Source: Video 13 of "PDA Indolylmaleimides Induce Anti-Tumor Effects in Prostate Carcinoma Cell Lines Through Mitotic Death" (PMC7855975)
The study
The authors expose two human prostate carcinoma cell lines (PC-3 and LNCaP) and one canine line (CT1258) to two synthetic indolylmaleimide compounds, PDA-66 and PDA-377, and compare their responses with those of solvent (DMSO) controls.

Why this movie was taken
It is one of a set of live cell imaging movies covering the cell lines and conditions. The file has no cell line or dose label and the numbering is ambiguous. It may show LNCaP cells with 2.5 µM PDA-66 or 10 µM PDA-377, or CT1258 cells with 10 µM PDA-66; the line, compound and dose are therefore unsure. Cells were seeded at 10,000 per well in 96-well plates and grown overnight before treatment. Single panel, greyscale images without a described fluorescent marker; grey levels report no specific molecule. One image every 15 min for 72 h (289 frames); the printed clock runs from 0 to 3 days. Scale bar 250 µm.

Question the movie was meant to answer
How do the number, shape and behaviour of the cells compare over three days in this condition, if they change at all?

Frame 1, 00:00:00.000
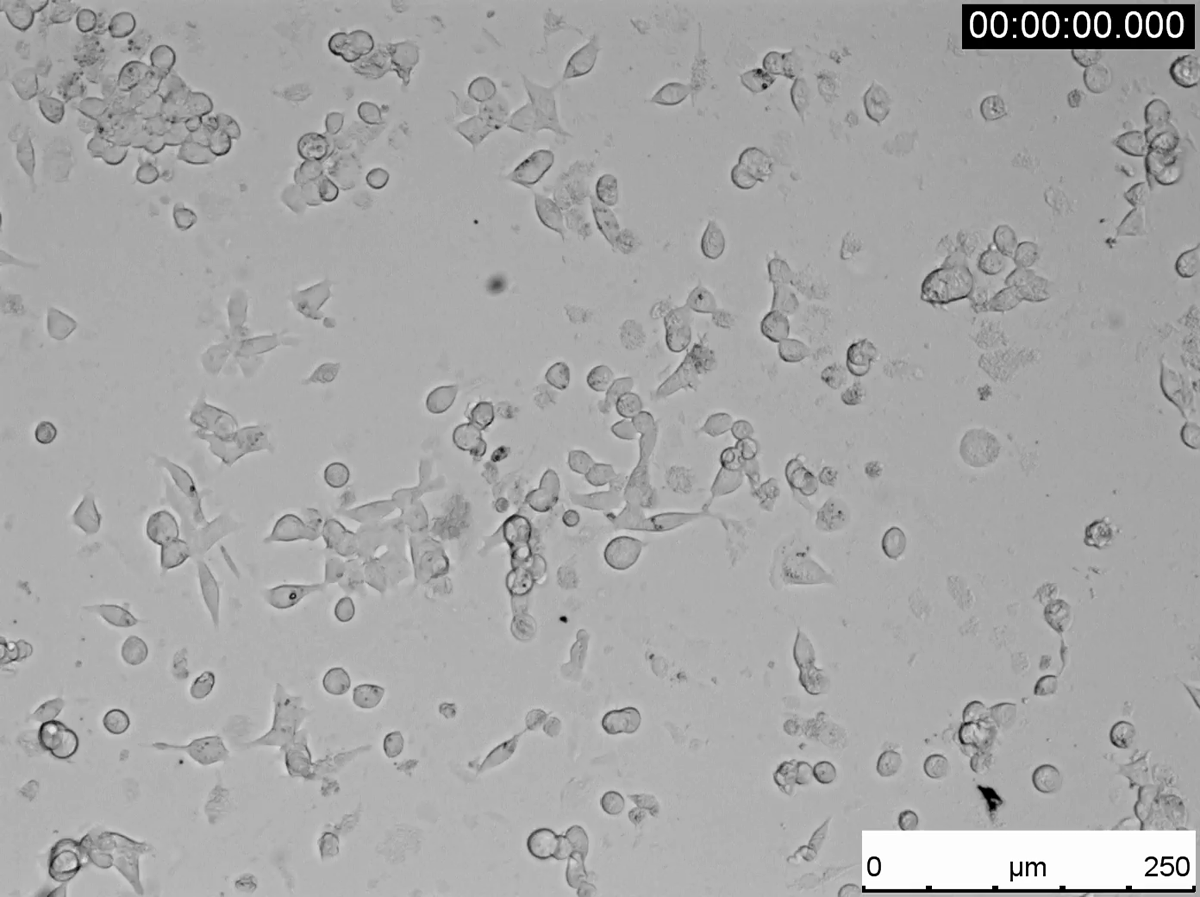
These are prostate carcinoma cells, which normally grip the plastic through integrin adhesions, spread on actin and microtubules, and round up briefly to divide before their daughters flatten again. Their number reflects division balanced against death and detachment. Indolylmaleimides were developed largely as kinase inhibitors. PDA-66 is an analogue of the GSK-3 inhibitor SB-216763, yet in leukaemia cells it did not significantly inhibit GSK-3; it depolymerises microtubules instead (PMC5085236). The experiment therefore asks whether the cells keep spreading and dividing, stall in a rounded state, or die. The cell line, compound and dose are uncertain, so none can be assumed here.

At time zero the population is sparse and only partly spread. Some cells are anchored, with spindle or polygonal bodies and thin processes, and several form flat patches or chains joined by contacts. Many others are round, singly or in clumps such as the large one near the upper left corner. So many round cells probably reflect weak or incomplete attachment after one night, although some could be in mitosis or dying; one unlabelled image cannot separate these. Grainy, ragged bodies and fragments between the smooth-edged cells are probably cells that died during plating, so some death likely predates any drug effect. Most cells have smooth, intact outlines, and there is ample free surface to grow into.

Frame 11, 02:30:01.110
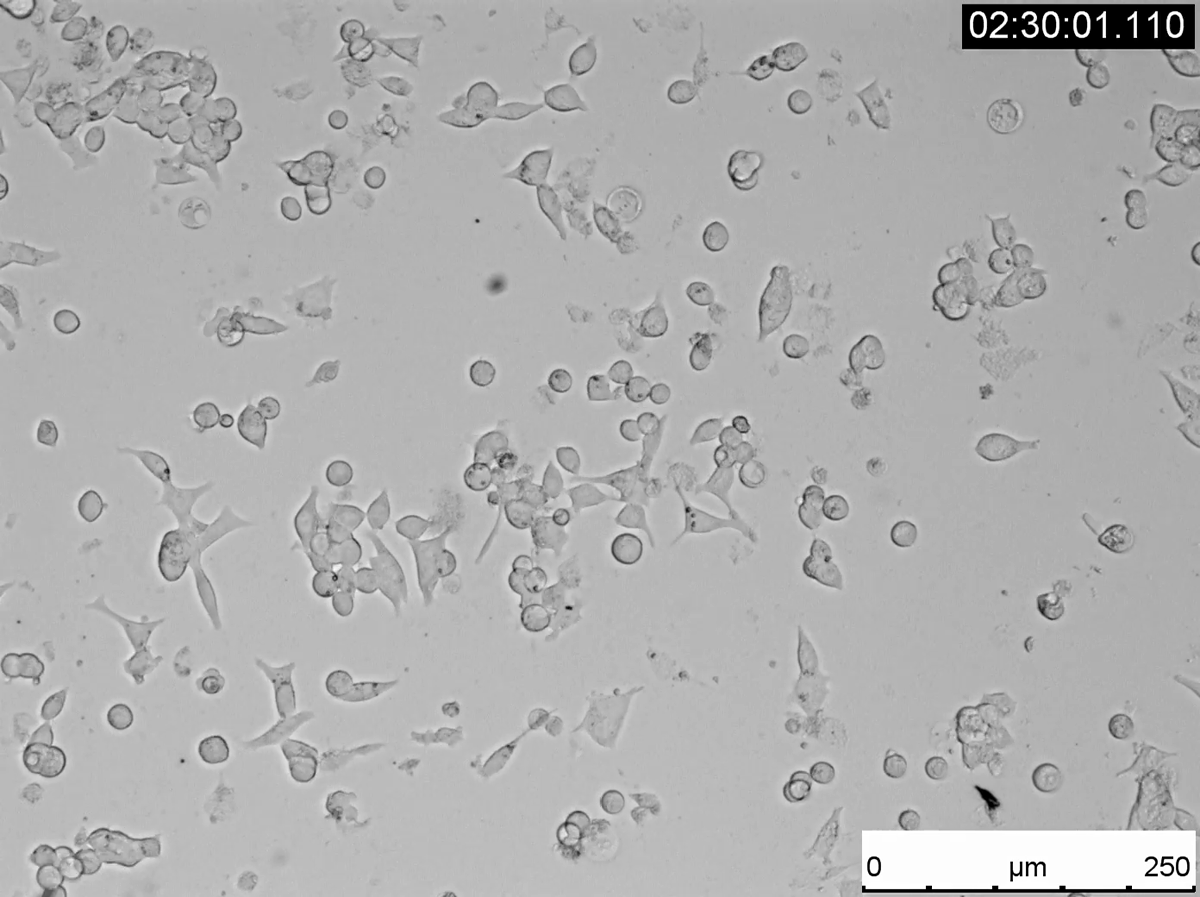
The cells are actively remodelling their attachments, with spreading and retraction running side by side, so actin and adhesion turnover clearly still work. Some round or compact cells flatten into elongated or polygonal forms, and cells crawl out from the edge of the large upper-left clump. In the central-left patch the trend is opposite: its thin cells pull together into a tighter cluster, and one cell carrying a dark vesicle spreads, then rounds within about an hour. Such quick reversals suggest contractility outpacing adhesion locally, rather than cells committed to mitosis or death.

Several isolated cells stay round throughout, including the large one right of centre-bottom of the central group. Weak attachment or a mitotic delay could both explain this; I see no unambiguous division. A few formerly compact cells have swollen into pale, thin-rimmed balloons with grainy contents, which probably means failing membrane control and lytic death. Without the control, neither behaviour can be assigned to the compound.

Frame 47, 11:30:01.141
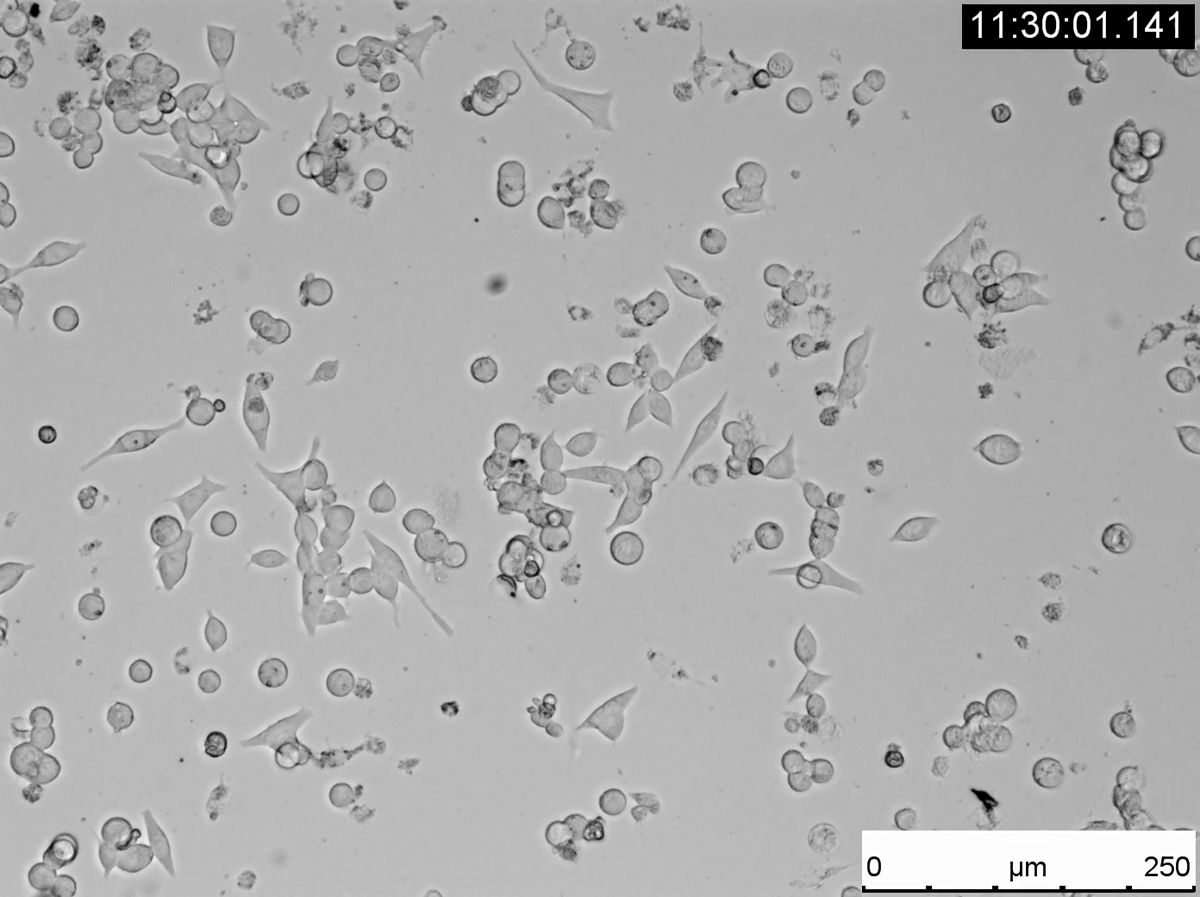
The population is shifting toward contraction and rounding, although part of it can still spread. One cell near the top does something more like mitosis: it is anchored until about 3.5 h, rounds to a sphere about 22 µm wide by 4 h, blebs violently at 4.5–4.75 h, and by 6 h is a two-lobed body with a furrow across it. It is still furrowed, joined and unspread at 11.5 h. Mitotic rounding followed by incomplete cytokinesis fits this order; an abnormal constriction without mitosis is possible, since chromosomes are not visible.

Below the central-left patch, the branched chain of flat cells near the left edge pulls in its processes and breaks into compact bodies. In the central group, the cell with dark vesicles elongates, then shortens over a few hours and stays round. Elsewhere the cluster on the right fans out, and a spindle cell extends beside the central group, so protrusion is not lost everywhere.

The large round cell by the central group has stayed round for the whole interval, long for normal mitosis, so a mitotic delay or failed attachment is likelier. Another round cell above this group turns ragged, blebs, then becomes round again, showing violent cortical contraction. The pale balloons have collapsed, supporting lysis, and several cells have shrunk into small dark bodies, probably apoptotic. Without the control none of this can be credited to the compound.

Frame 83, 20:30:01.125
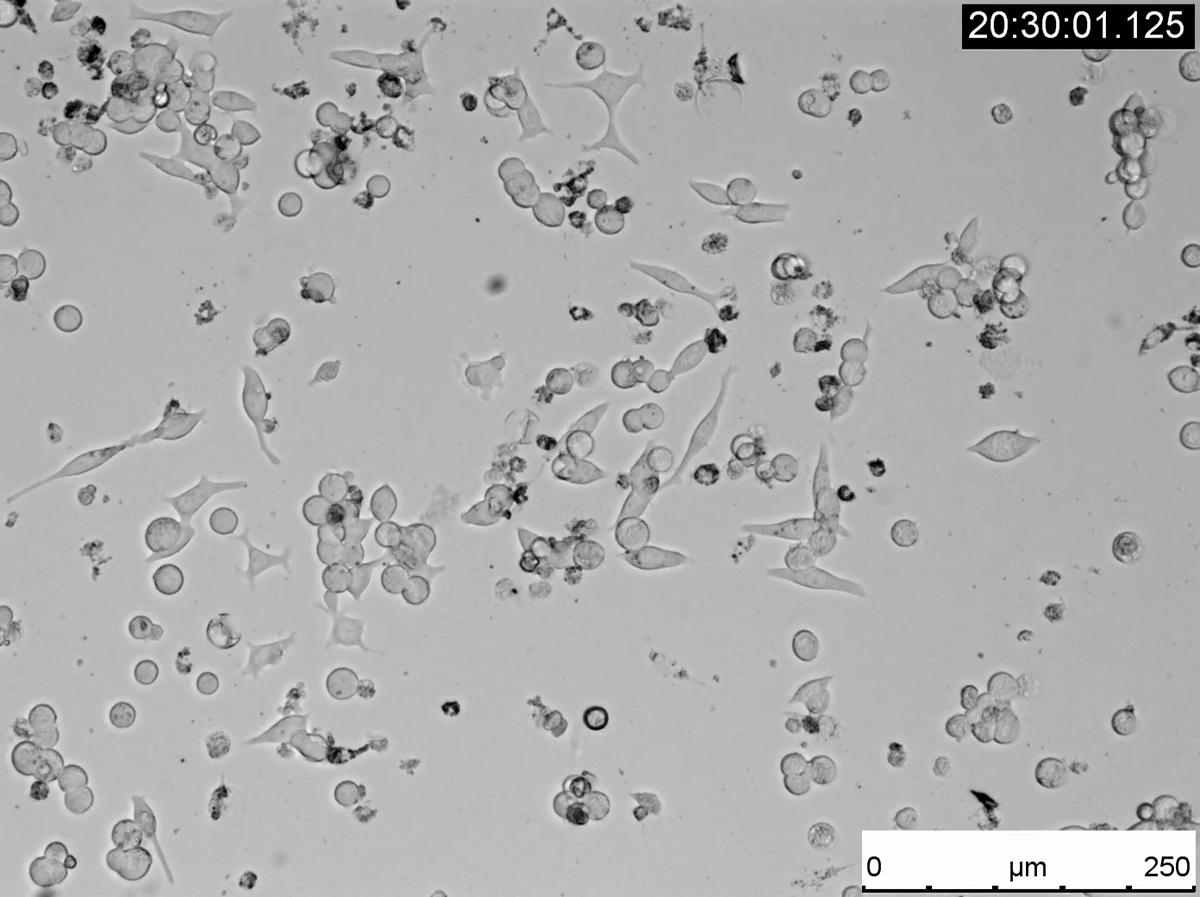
The population is splitting further: some cells contract and die while neighbours spread. The central-left patch retracts its long processes within about 1.5 h and becomes a clump of round cells, so tension has probably overcome adhesion there. Nearby small spindle cells flatten into star shapes, and a spindle cell near the top grows several long arms. Actin protrusion therefore persists, although without a single stable front-rear axis, which would fit altered microtubules but is not specific to them.

Death takes two visible forms. A round cell above the central group blebs, then condenses into a dark body within about 3 h, an apoptosis-like sequence. Another in that group swells into a balloon and becomes a pale ghost, suggesting lysis.

One isolated cell left of the group throws out lobes and blebs from 11.75 to 15 h, is a short spindle for one frame at 17.75 h, and flattens as one cell by 20.5 h. Its smooth round spells last under 2 h, so an unstable, contractile cortex fits better than one long mitosis.

The furrowed cell near the top stays joined and rounded, and from about 17.5 h a second constriction gives it three lobes. That supports abnormal cleavage, perhaps multipolar, although no daughter has spread. I see no clear increase in living cells.

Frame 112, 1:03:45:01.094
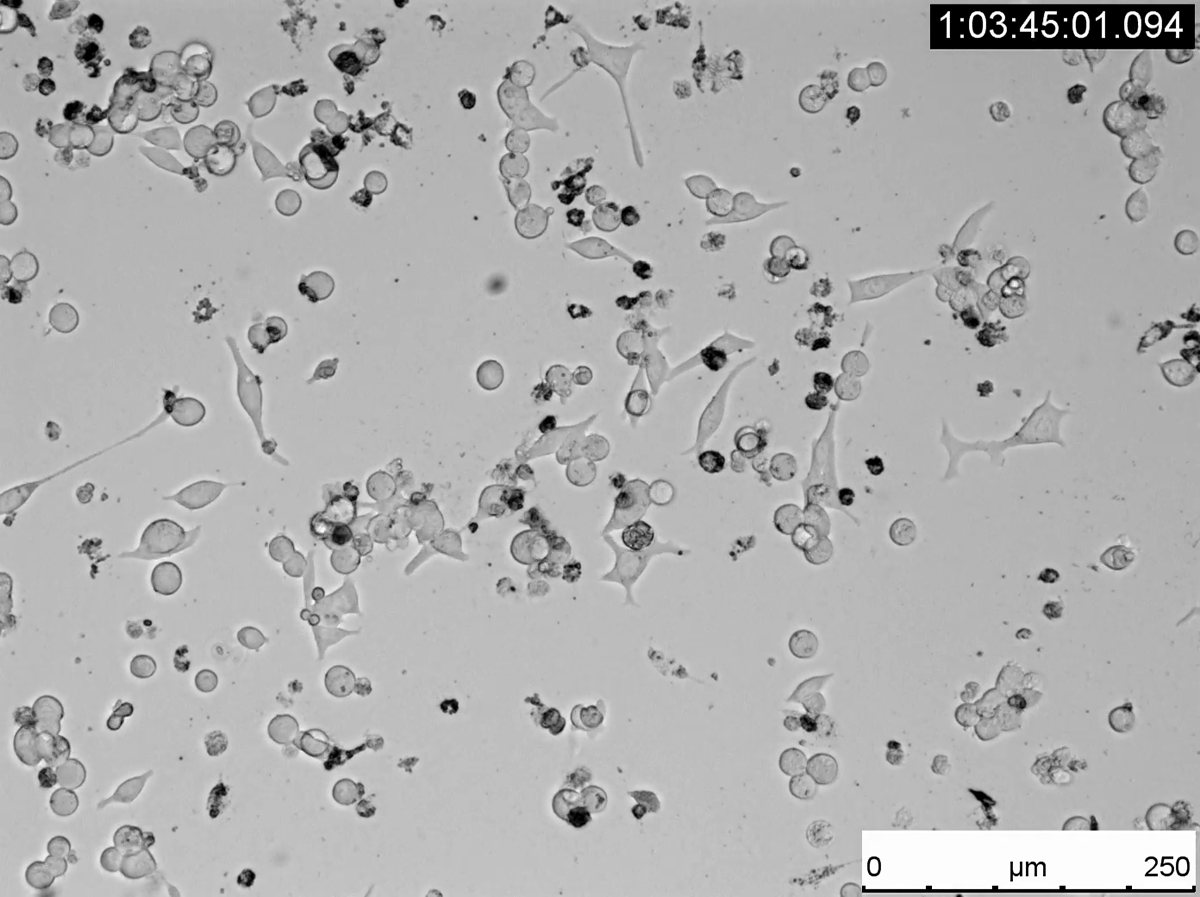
Some cells are cycling between adhesion and contraction, while death continues around them. The isolated cell left of the central group contracts and blebs, smooths into a compact body, stretches into a spindle by about 24 h, then rounds again by 26.5 h, always as one cell. Unstable adhesion under strong cortical contractility fits this repeated switching.

The three-lobed cell near the top resolves between about 21 and 24 h into a chain of three touching spheres, each about 18–21 µm wide. One body has become three, so a multipolar or stepwise cleavage is the best explanation. None spreads, and without a nuclear marker I cannot say that each is a complete cell.

The large round cell at the lower edge of the central group meets another fate. It stays smooth to 26.25 h, turns grainy and blebbed at 26.5–26.75 h, and is dark and condensed by about 27.25 h. That resembles apoptosis, possibly after mitotic arrest, but chromosomes are not visible. At lower left another smooth round cell breaks into ragged and rounded pieces at 26.75 h and is a dark two-lobed body by 27.75 h. The central-left patch also blebs and gains dark bodies.

Other cells keep their protrusive machinery: the spindle cell right of the central group extends a long branched arm, and one near the dying cell becomes star-shaped. No net growth is visible.

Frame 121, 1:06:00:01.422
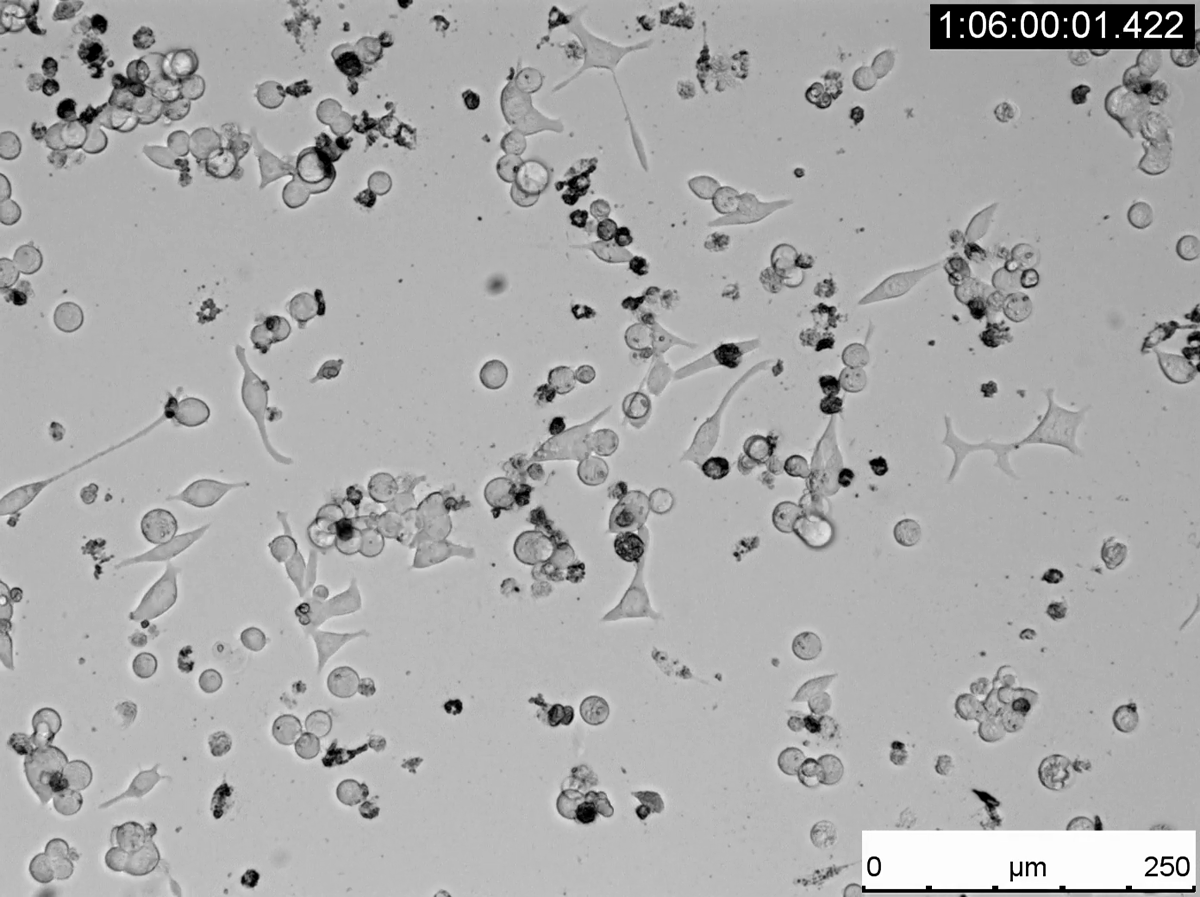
The cells still switch reversibly between rounded and spread states, which shows that many round cells remain alive and can rebuild adhesions. Left of the central-left patch, a round cell flattens into a triangle by about 29 h, then narrows into a spindle by 30 h. Just above it, what looked like a single cell with a domed centre separates into a round cell and a spindle. They probably overlapped, since fresh mitotic daughters would not normally include one already flat.

In the central group, the star-shaped cell loses most of its arms and becomes triangular, so its protrusions are short-lived.

Death continues alongside. A round cell beneath the upper chain abruptly breaks into smaller, dark bodies around 29.5 h, an apoptosis-like change. The dark two-lobed body at lower left fades to granular debris by about 29 h, so it was one dying cell in pieces, not a pair of daughters. In the upper chain the cell at the end, which is not one of the three spheres from the furrowed cell, becomes a pale balloon, and a similar one appears in the clump right of the central group. Failing volume control is possible, but so is a cell or bleb lifted out of focus. The three spheres stay round and attached. Net growth is not evident.

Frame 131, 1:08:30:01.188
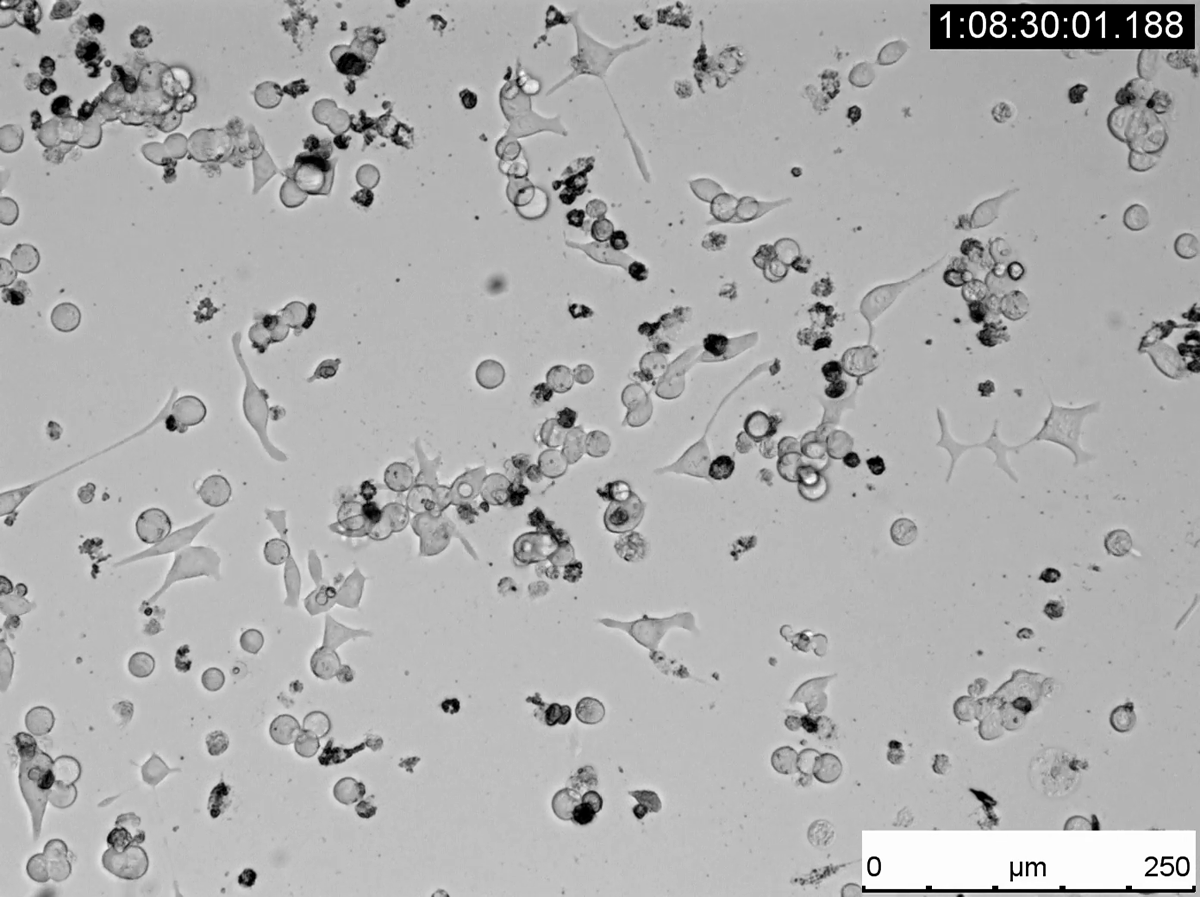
Contraction dominates in the central group, although detached cells can still respread. A flat cell at its left side rounds up by about 32 h, and the long cell at its right draws its body into a compact clump by 32.5 h; actomyosin tension has probably exceeded adhesion there. By contrast, the triangular cell beneath the group loses its link to the dark dying cell within 30 min, moves away and spreads into a broad two-armed shape, so its adhesion and protrusion machinery still works.

Left of the central-left patch, the cell that had become a spindle at 30 h stays spread: it lengthens to about 31.5 h, then widens one end into a fan by 32.5 h while a thin tail keeps hold of debris. A different spindle just above rounds between 30.75 and 31 h and stays round. Neighbours on the same surface can therefore sit in opposite phases of this shape cycle.

Dead cells progress too. The dark cell in the central group turns pale and grainy around 32 h, probably secondary necrosis after condensation. At lower right, a granular round cell swells into a faint ghost over about 2 h, consistent with membrane rupture. I see no clear division or net growth.

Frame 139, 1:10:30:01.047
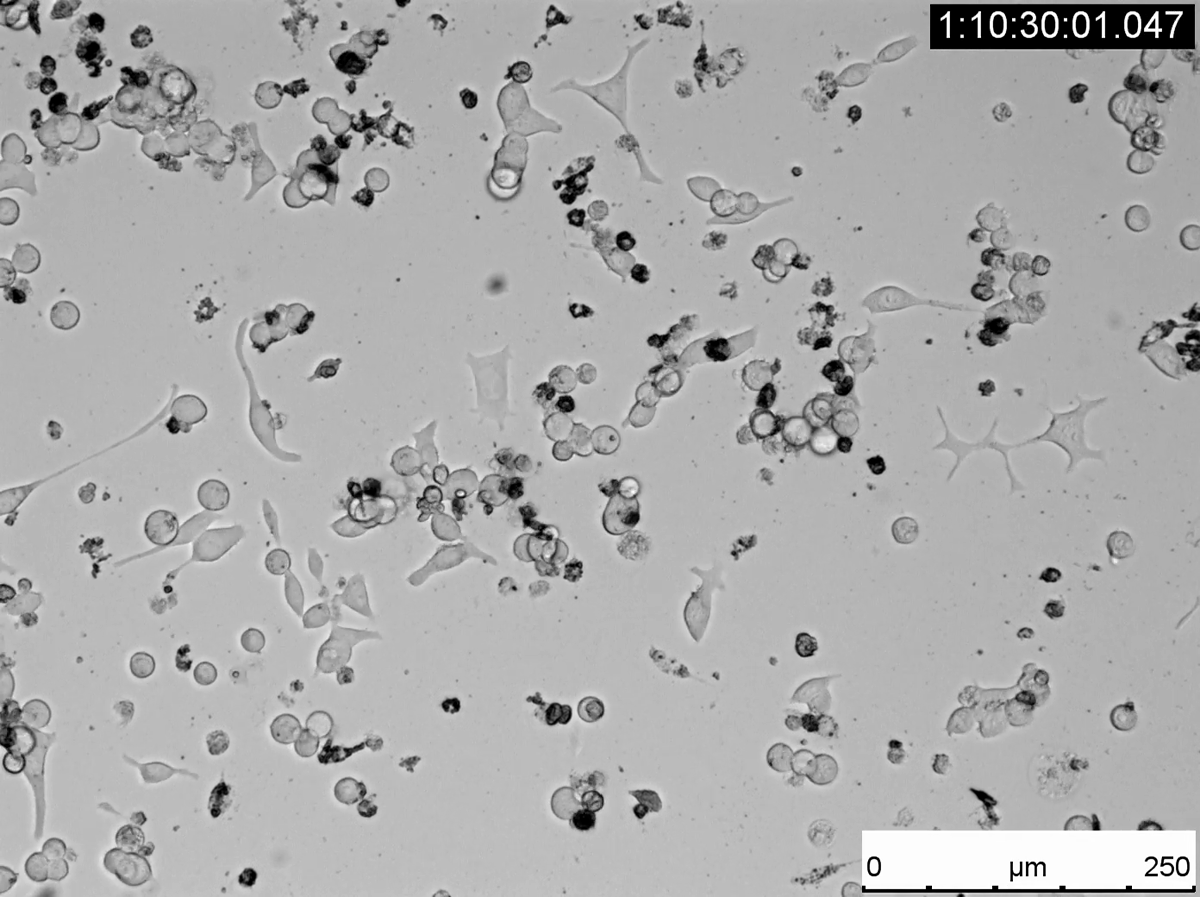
Adhesion and contractility keep trading places, and the switches are fast. An isolated round cell left of the central group bulges into a spindle at about 33.5 h and is a broad, very thin sheet by 34.25 h, still as one cell, so its actin and adhesion machinery was intact while round. In the central group the opposite happens: a stretched cell with a long tail holds its shape until 33.5 h, then within 15 min its body recoils to the tail's anchored tip and rounds up, apparently dragging a dark dead cell with it. That fits stored actomyosin tension being released when adhesions under the body fail.

Beneath the group, the two-armed cell withdraws its arms, then repolarises into a spindle with a new branched process, showing again that its polarity is unstable.

To its right, a violently blebbing cell condenses into a small dark body by about 33.25 h, resembling apoptosis. I see no clear division, so shape cycling and death still proceed without evident growth.

